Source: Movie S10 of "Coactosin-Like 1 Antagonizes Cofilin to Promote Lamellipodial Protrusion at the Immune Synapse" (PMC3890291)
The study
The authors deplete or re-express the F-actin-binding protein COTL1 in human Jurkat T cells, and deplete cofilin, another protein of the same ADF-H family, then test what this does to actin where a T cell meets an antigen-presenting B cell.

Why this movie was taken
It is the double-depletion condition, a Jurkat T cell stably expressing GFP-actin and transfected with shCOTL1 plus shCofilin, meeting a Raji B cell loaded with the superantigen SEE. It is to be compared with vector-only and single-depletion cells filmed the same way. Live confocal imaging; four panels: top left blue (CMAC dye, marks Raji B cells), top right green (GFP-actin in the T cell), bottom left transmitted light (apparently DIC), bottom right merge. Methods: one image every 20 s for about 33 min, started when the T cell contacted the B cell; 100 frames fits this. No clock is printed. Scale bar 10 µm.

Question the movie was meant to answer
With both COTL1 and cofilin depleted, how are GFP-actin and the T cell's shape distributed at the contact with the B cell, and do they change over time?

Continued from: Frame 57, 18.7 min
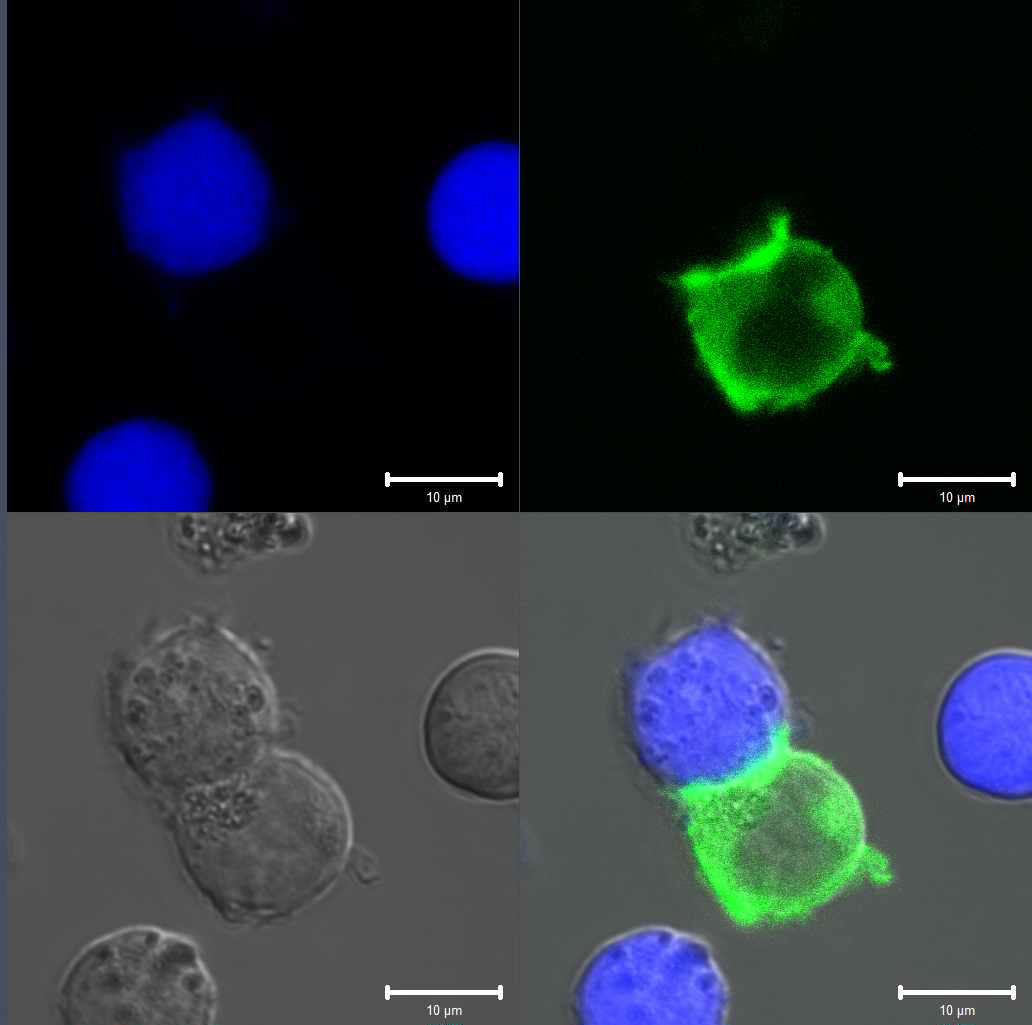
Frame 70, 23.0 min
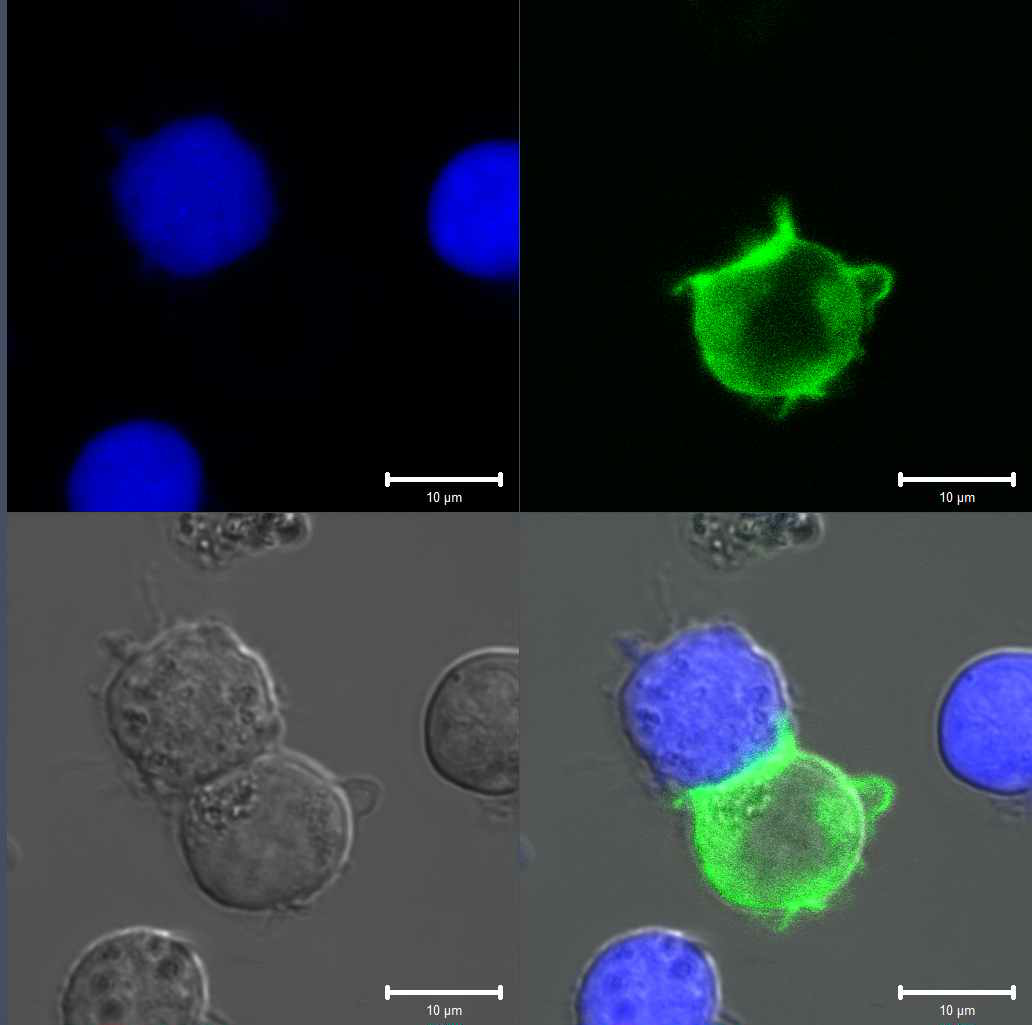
The T cell is rounding up behind a synapse that it still holds, while its actin keeps making and dismantling ruffles elsewhere. The actin-rich rear corner persists to about 20.7 min, then disperses, and the straight flank bulges outward, probably as local cortical tension relaxes or evens out.

The contact stays near 9–10 µm, but its curve straightens. The left end thins until about 20.7 min, then by 23.0 min is again a dense, narrower knot bearing a small spike. The GFP-actin band stays heaviest toward the stalk, which lengthens by about 1 µm. The share of actin near the B cell holds at about 27–28%, so the synapse is no longer losing it. There is still no clear central clearing, and the organelles remain beside the interface, next to its thinner middle stretch.

The hooked stub shrinks away. A new thin sheet lifts from the free shoulder by 20.7 min, arches out several micrometres by 22.3 min, then curls into a loop by 23.0 min. Because this loop began as an open sheet, it is most likely a curled ruffle, and it supports the same reading of the similar loop at 11.7–12.3 min. Small folds at the rear also become spikes.

The B cell extends fine processes and a CMAC-positive side protrusion.

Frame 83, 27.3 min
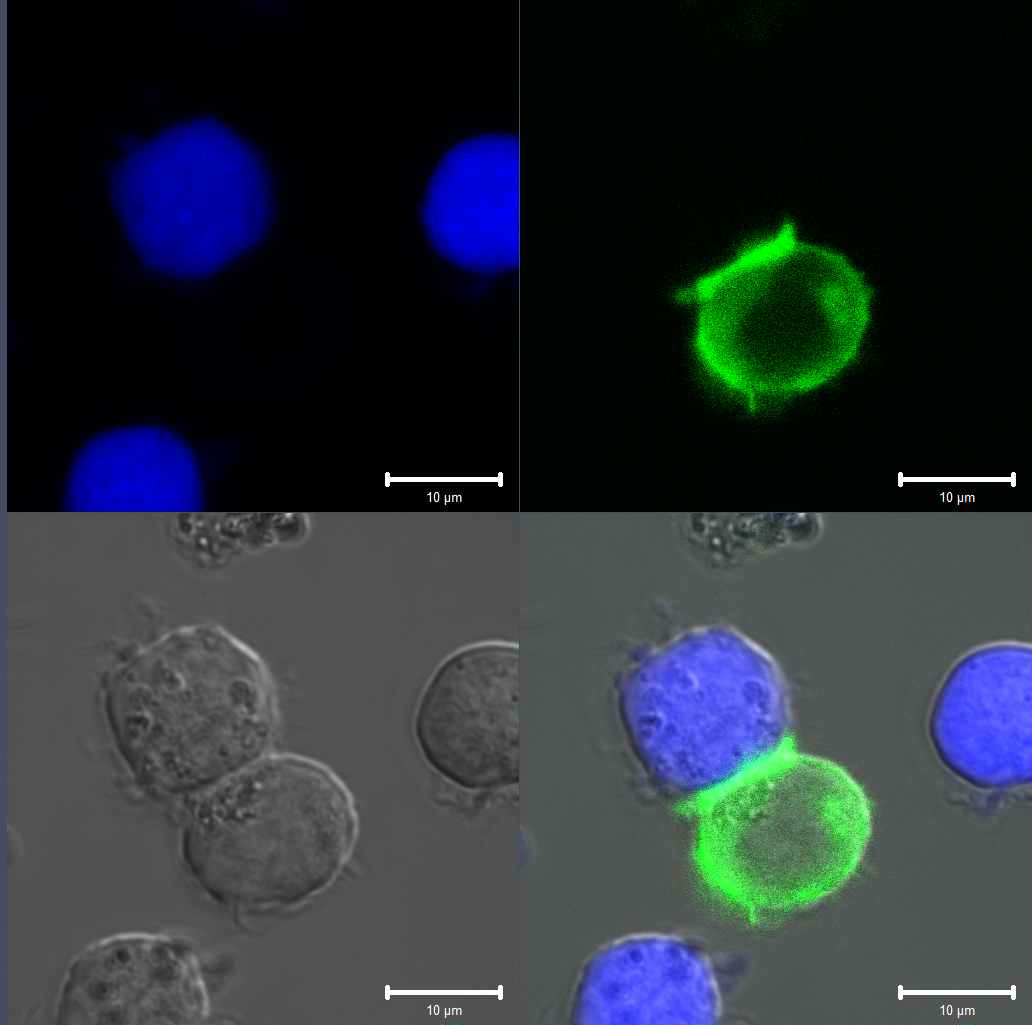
The T cell is pulling in its free-side protrusions and smoothing its cortex, while the synapse settles into a flatter, more compact plate. The shoulder loop shrinks to a bright knob by 24.3 min and is almost gone by 26.0 min. Because the knob stays actin-rich as it shortens, this fits a ruffle folding back into the cortex. At the rear, a spike gives way to a faint fan by 23.7–24.3 min, which then narrows to one thin spike. Protrusive actin is thus still turning over within minutes, though the new structures are smaller than before.

At the contact, the stalk along the B cell shortens by about 2 µm, reversing its recent growth, probably through retraction or loss of actin at its tip. GFP-actin remains dense along a nearly straight interface of about 10 µm, without clear central clearing, and the organelles stay against it. The core synapse therefore outlasts its lamella. Cortical GFP-actin also strengthens on the T cell's left rear flank, possibly as another ruffle begins or folds down there.

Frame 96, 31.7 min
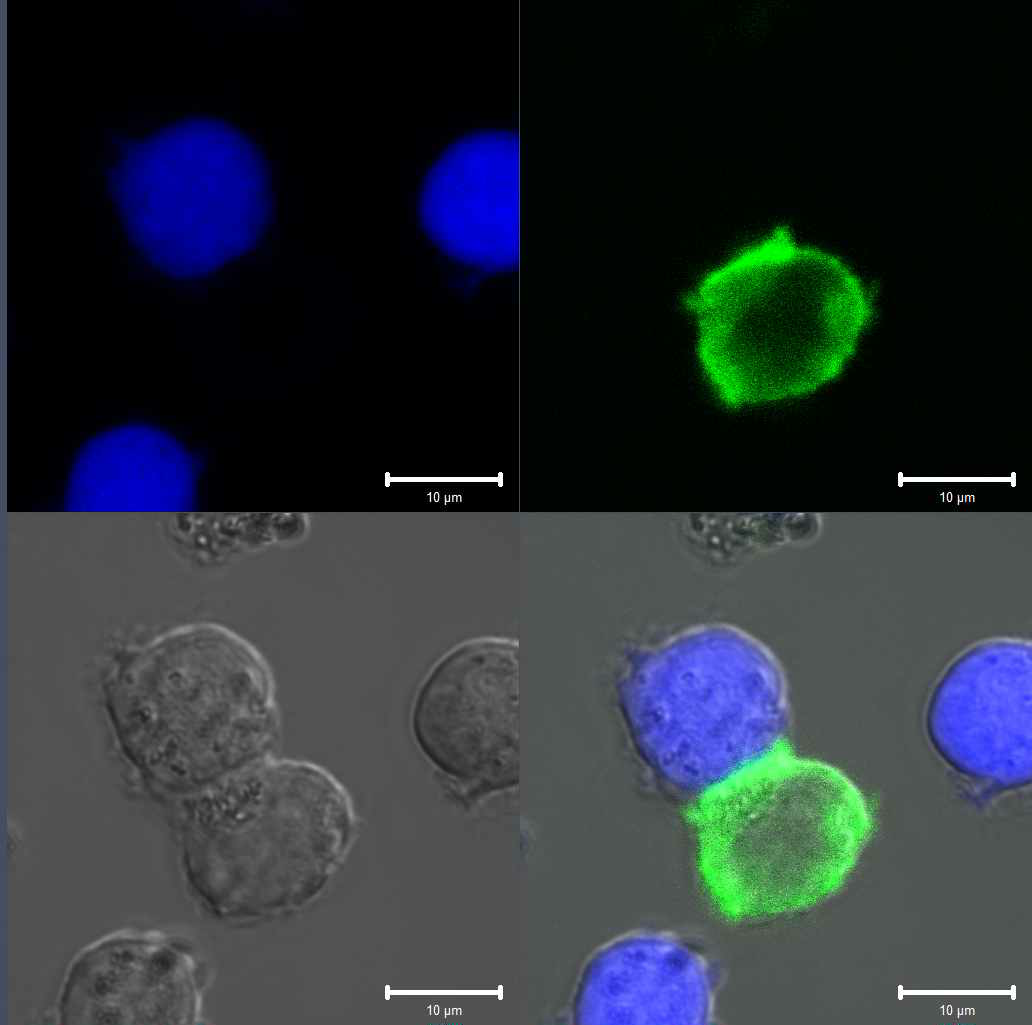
The T cell still holds its synapse, which shrinks slightly at both ends while a protrusion cycle runs at the rear. The stalk sinks to a stub and then a small wedge, and the left spike and the knot at its base lose actin, so the GFP-actin belt along the B cell shortens by about 1 µm, to roughly 9 µm. Between these ends the band is not lost: its thinner middle stretch keeps its brightness or gains a little, and it stays thickest beside the stalk. The share of the cell's actin near the B cell slips only from about 26 to 23%. Local disassembly at the edges, or contraction of the belt, could explain this trimming; there is still no central clearing. The organelles remain against the contact, so polarity holds.

At the left rear flank, a faint lobe swells outside the brighter cortex by 28.7 min as the neighbouring spike folds toward it. The lobe narrows to a point by 30.3 min, then shrinks into a blunt, actin-rich corner. This supports the ruffle suspected earlier, although a bleb regaining its cortex is possible. Small bumps also roughen the free flank, so cortical actin remains dynamic. The B cell's outline scarcely changes.

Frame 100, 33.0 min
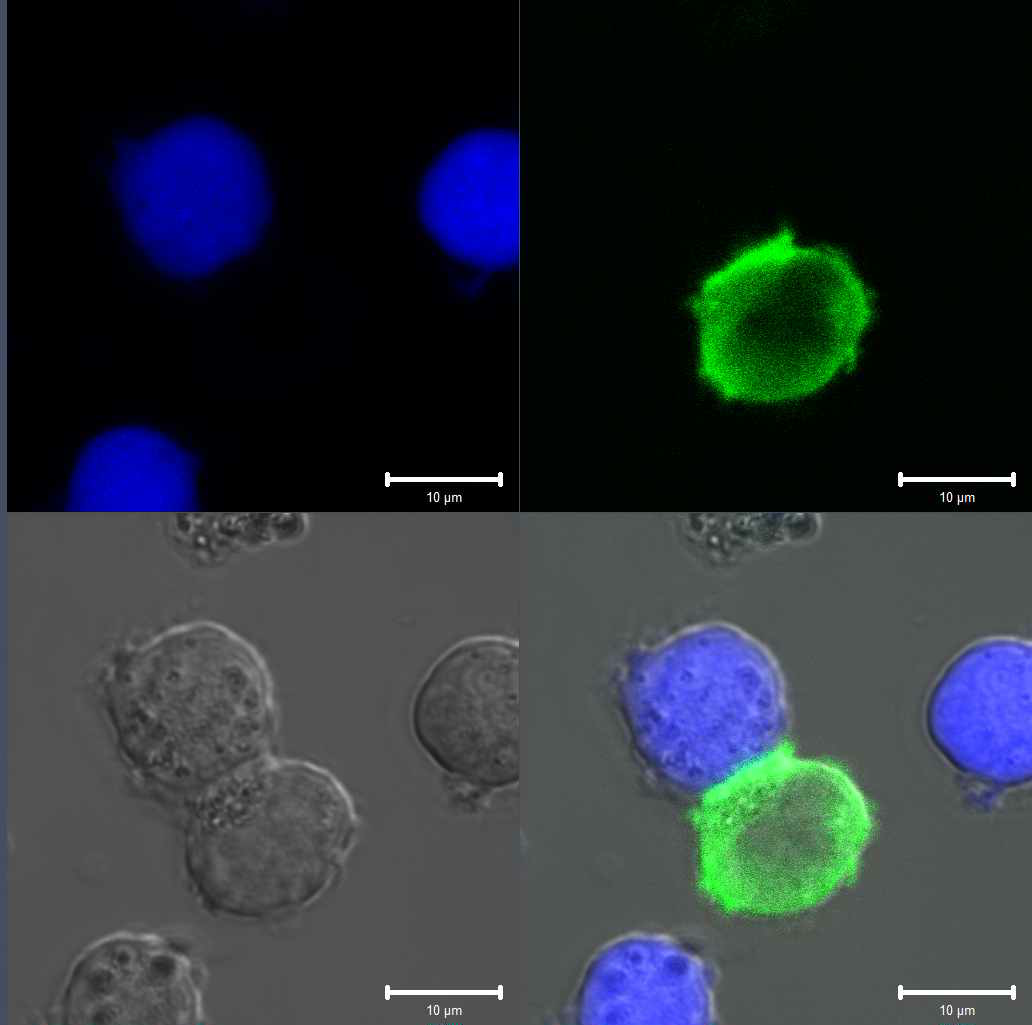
The T cell ends the movie still holding a polarised synapse while its free cortex keeps making small ruffles. GFP-actin stays dense over most of the contact, heaviest toward the stalk. The stalk's tip sharpens and then blunts, the left spike shortens slightly, and the organelles remain against the interface.

On the free flank, a spike stands out by 32.3 min and folds toward the cortex by 33.0 min, while fine projections at the shoulder become a short, frayed fringe. The actin-rich rear corner loses brightness and rounds off, probably as filaments disassemble or spread along the cortex.

Over 33 min, this cell has therefore recruited actin, with up to about 48% of its GFP-actin near the B cell at 8–10 min, and kept its core contact without clear central clearing, while its early lamella receded and that share fell to about 22%. Cortical turnover continued, so residual protein or other actin regulators probably suffice for it. The vector-only cell filmed in the same study also spreads a lamella early and then withdraws it, leaving an even smaller contact, so the retreat need not come from the depletions. The shCOTL1-only cell never spreads such a lamella. With one cell per condition, these differences are suggestive only.

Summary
A T cell recognising SEE on a B cell builds actin at the contact. In other T cells, Arp2/3-driven assembly extends a lamella over the partner, and filament turnover and myosin reshape it. Here GFP-actin was already dense at the interface at 0.0 min, despite both shRNAs. The lamella extended at first, then remodelled unevenly: one flap partly withdrew by 3.3 min while the opposite edge still advanced until about 8.0 min. The share of the cell's GFP-actin near the B cell rose from about 40 to 48% by 8–10 min as the body dimmed. Granular organelles clustered beside the synapse by 3.3 min and remained there, so the cell polarised its interior.

From about 10 min the lamella receded on both flanks, the visible contact shortened from about 12 to 10 µm by 14.7 min, and the share of actin near the B cell fell to about 27% by 16.7 min. The body brightened again and the total hardly changed over this period, so actin moved from synapse to body rather than bleaching. The T cell kept the contact, rounded up behind it and repeatedly made and withdrew ruffles on its free cortex. By 33.0 min the synapse was a flatter, compact plate about 9 µm long holding about 22% of the signal. Contraction, weaker adhesion or reduced net assembly at the lamella's edge could explain the retreat.

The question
In this cell, GFP-actin concentrates at the interface and in lamellar flaps beyond it (0.0 to 10 min). The flaps then shrink to a blunt edge and a stalk (14.7 min), and the contact straightens (23.0 min) and remains, with less actin, at 33.0 min. The T cell tapers toward the B cell early and rounds later, while its free cortex keeps ruffling.

The companion movies help. The vector-only cell also spreads a lamella along both flanks, with about 56% of its actin near the B cell at 3.3 min, and then shrinks its contact to a small knob, so retreat is not special to the double depletion. The shCOTL1-only cell confines its actin to the contact, with no broad lamella (at most about 36%). The shCofilin-only cell throws large sheets around the B cell by 10 min before condensing to a patch. The double-depleted cell thus resembles the vector cell in making a lamella, as expected if COTL1 mainly opposes cofilin. One cell per condition and unmeasured knockdown make this suggestive only.

No clear central clearing appears: the thinnest mid-interface stretch dips by only about a quarter, whereas early contacts of the vector and shCOTL1 cells dip by about half. One optical plane and saturated signal could still hide some.

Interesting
1. Organelles sit beside the thin, off-centre stretch of the actin band from 5.7 to 23.0 min. In cytotoxic T cells the centrosome and granules dock where cortical actin is reduced (PMC4448150), and in Jurkat cells actin clearing accompanies secretory polarity (PMC7890359). Here the thinning is modest; confidence is low to moderate. Test: image centrosome, lysosomes and F-actin in three dimensions, then move the centrosome by perturbing dynein.

2. Free-side ruffles become prominent from 12.3 to 14.7 min, as actin leaves the synapse. The redistribution is clear, but a causal link is uncertain: the vector cell also returns actin to its body yet stays smooth, while the shCofilin-only cell has a spiky cortex late. Cofilin loss may favour free-cortex protrusion. Test: score ruffles in many cells of each condition, imaging Rac and WAVE2 reporters.

3. The B cell also changes shape, drawing in its polar tuft by 8.0 min and later extending CMAC-positive side protrusions (23.0 min). This could be a response to contact or ordinary B-cell motility. Confidence in a response is low, since a neighbouring B cell without a visible T cell also has protrusions at 33.0 min. Test: compare labelled B-cell actin with and without SEE and T cells.

